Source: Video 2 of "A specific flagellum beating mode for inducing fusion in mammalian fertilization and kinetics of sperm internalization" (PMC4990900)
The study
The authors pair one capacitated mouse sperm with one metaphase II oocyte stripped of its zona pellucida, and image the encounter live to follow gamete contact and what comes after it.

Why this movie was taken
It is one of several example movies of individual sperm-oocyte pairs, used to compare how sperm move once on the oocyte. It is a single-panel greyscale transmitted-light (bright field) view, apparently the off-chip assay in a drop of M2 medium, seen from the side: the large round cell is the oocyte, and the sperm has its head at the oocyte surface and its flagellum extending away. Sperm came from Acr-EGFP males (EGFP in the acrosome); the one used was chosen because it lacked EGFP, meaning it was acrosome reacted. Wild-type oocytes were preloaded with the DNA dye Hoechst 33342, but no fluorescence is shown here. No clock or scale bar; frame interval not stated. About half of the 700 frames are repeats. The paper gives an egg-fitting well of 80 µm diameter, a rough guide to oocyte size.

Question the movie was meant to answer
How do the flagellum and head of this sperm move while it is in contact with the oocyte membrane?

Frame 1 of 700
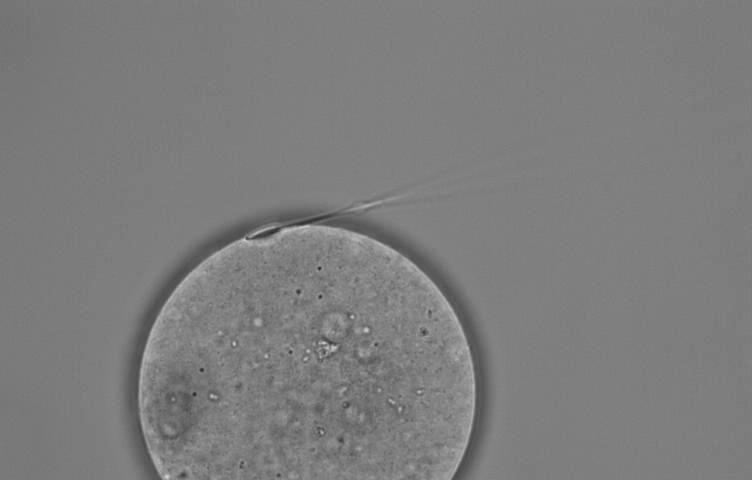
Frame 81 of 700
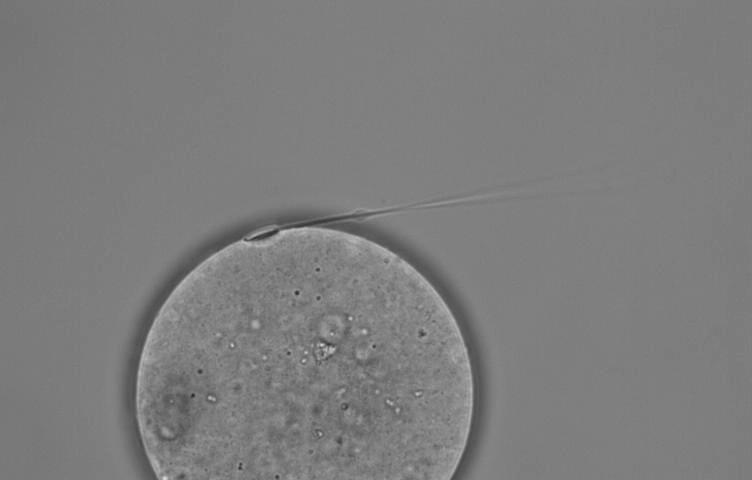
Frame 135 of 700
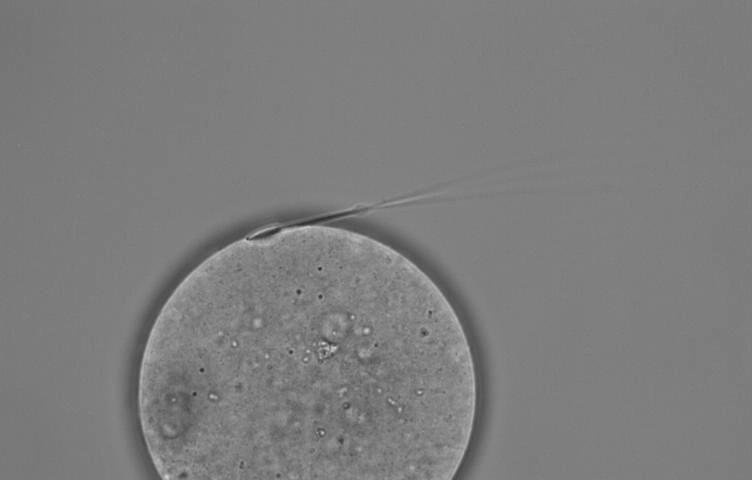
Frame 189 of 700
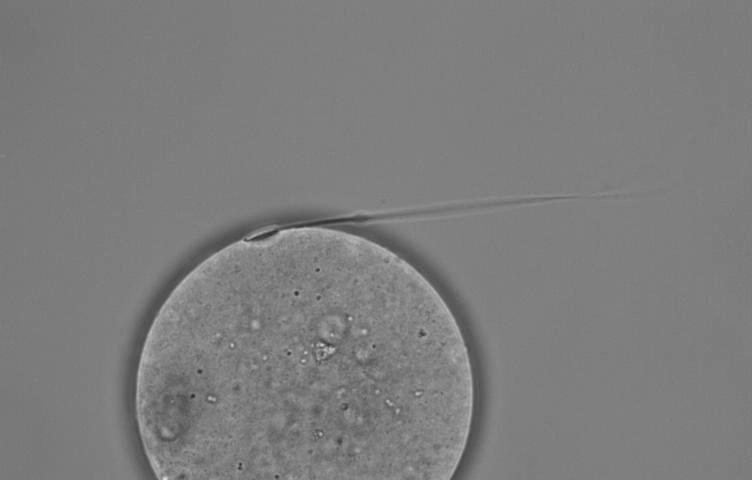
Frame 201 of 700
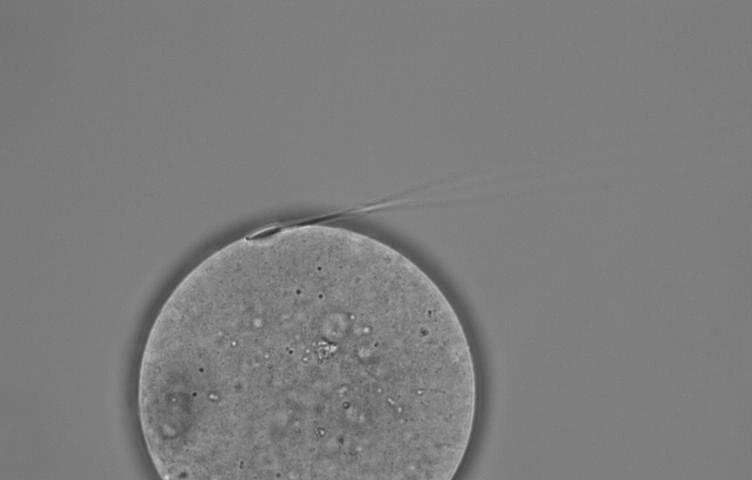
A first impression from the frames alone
The oocyte recoils after each push, so something must supply a restoring force. Seen: the oocyte, its inclusions and the head shift together by roughly 0.5 µm toward the head end when the midpiece lowers, and return almost fully when it lifts (e.g. 321 to 331, 361 to 373, 577 to 585, 625 to 647). Known: at low Reynolds number, a free cell stops when thrust falls but does not move back. Inference: drag alone, which my notes invoked, cannot explain the return. Either the oocyte is elastically anchored (zona-free oocytes tend to stick to dishes), it rocks back under gravity, or the wide beat pulls it back. Each option gives a different meaning to displacement as a readout of thrust.

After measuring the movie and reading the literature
Sperm-pushed egg rocks on dish and returns
In one filmed sperm-egg pair, each of 14 tail dips was matched by the egg tilting and shifting by roughly two thirds of a micrometre and then coming back, so this egg rocks instead of simply sliding; what brings it back was not tested.

What is untested comes first: no frame shows the dish contact or a stopped tail, so what returns this oocyte was not tested. What is shown is how it moves, in one oocyte.

When the sperm lowers its tail, the oocyte shifts toward the head end and comes back when the tail lifts. Tracking confirms 14 excursions in frames 1-479, averaging 2.4 px at the inclusions against noise near 0.1 px. Returns are good on average; individual mismatches average 15% of amplitude, and two are large. The outline keeps its size.

The first reader argued that drag cannot move a cell back, so a restoring force is required. That is too quick. A free cell at low Reynolds number also returns if its tail retraces its path, and a tail can reverse its push. Position following tail state (R2 0.66, zero lag; integrated tail 0.07) fits either a spring or such recoil. Two points lean against a free cell: it moves down as the tail goes down, and its resting position stays within about 0.8 px over 480 frames of steady beating.

The movement is not a plain slide. Inclusions travel about three quarters as far as the outline, while artificially shifted frames give a ratio of one. Inclusions focusing further along the movie's refocus move least, clearly late and only weakly early. Using the refocus as a depth ruler, one side of the cell rises as the other sinks, along the push axis only, in 14 of 14 excursions; rest comparison and pure refocus show almost none, nor do synthetic shifts (earlier ruler). An earlier ruler, built from frames already in the pushed state, wrongly added a lift and halved the tilt. So the oocyte rocks. That the pivot is the dish is inferred, and the angle is poorly calibrated. The spread of inclusion ratios leaves room for some shear of the cell body as well.

In Video 3, with vigorous beating, oscillation comes with net drift, and a neighbouring oocyte moves about 15% as much. Return is therefore incomplete there, and tilt was not measured in it.

The source paper says oocytes move erratically off-chip but plots only flagellum angle and frequency; its off-chip side view, Fig. 6a, shows no displacement. Sperm-driven egg rotation with dish friction is known. What is left as new is a modest case: reversible rocking of one zona-free oocyte under one sperm. Displacement depends on depth and contact, so it should not be read directly as thrust.

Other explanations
1. Stage or camera shift: about 1%. Cannot tilt the cell or move inclusions less than the outline. No fixed dish object exists in the main movie to test directly; in Video 3 the neighbour moves about 15% as much, with r 0.72-0.85, so slight coupling is present.
2. Free cell retracing its path because the tail retraces its own (low Reynolds number): about 15%. Position tracks tail state, which fits this as well as a spring. Against, by inference: the cell moves down as the tail goes down, and its resting position stays within about 0.8 px over 480 frames of steady beating, with tiny in-plane spin. Not excluded, as no tail arrest was filmed.
3. Thrust reversal with drag only: about 8%. Integrated-tail R2 0.07, but tail height is only a proxy for thrust.
4. Pure elastic shear or cytoplasm lag without rotation: about 5%. Makes ratios below 1, but not a vertical tilt in 14 of 14 excursions; a mixture with rocking is possible and would explain the spread of ratios.
5. Gravity returning a rocking, flattened cell: not separated from adhesion; about 15%. A uniform sphere on a flat dish would not be returned by gravity (established knowledge).
6. Codec artefact: unlikely; ratios do not depend on inclusion contrast (rho -0.09). The codec itself was not simulated.

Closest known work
Nearest opened: PMC5335560 (Ishimoto, Ikawa and Okabe 2017; passages read): sperm bound to zona-intact mouse eggs rotate and translate them; simulated single-sperm force about 5.4 pN, with small oscillation from the beat; friction with the dish pins the egg. Same: sperm-driven egg motion constrained by the dish. Left as new: in a zona-free egg with one sperm, reversible out-of-plane rocking measured cycle by cycle. PMC12894720 (2025; passages read): push-up sperm head movements in zona-intact eggs; not whole-egg motion. PMC4990900 (source; opened): erratic oocyte movement stated, not analysed. Ravaux et al. 2018 (CD9 tides) was not found in my searches and not opened.

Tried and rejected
Stage motion, size change, in-plane spin and codec lag. Pure-drag integrated-tail model. First depth ruler, contaminated because frames 483-487 were already pushed (x 1.9-2.2 px); replaced by matched frames in a check. Edge width in a check not used (edges in different local coordinates). Distal tail centroid beyond x=560 not used. Interior/outline ratio in Video 3 rejected: fit poor, r=0.14 in y. Relaxation time not resolved: best fit at the one-frame limit. A check returned no output.

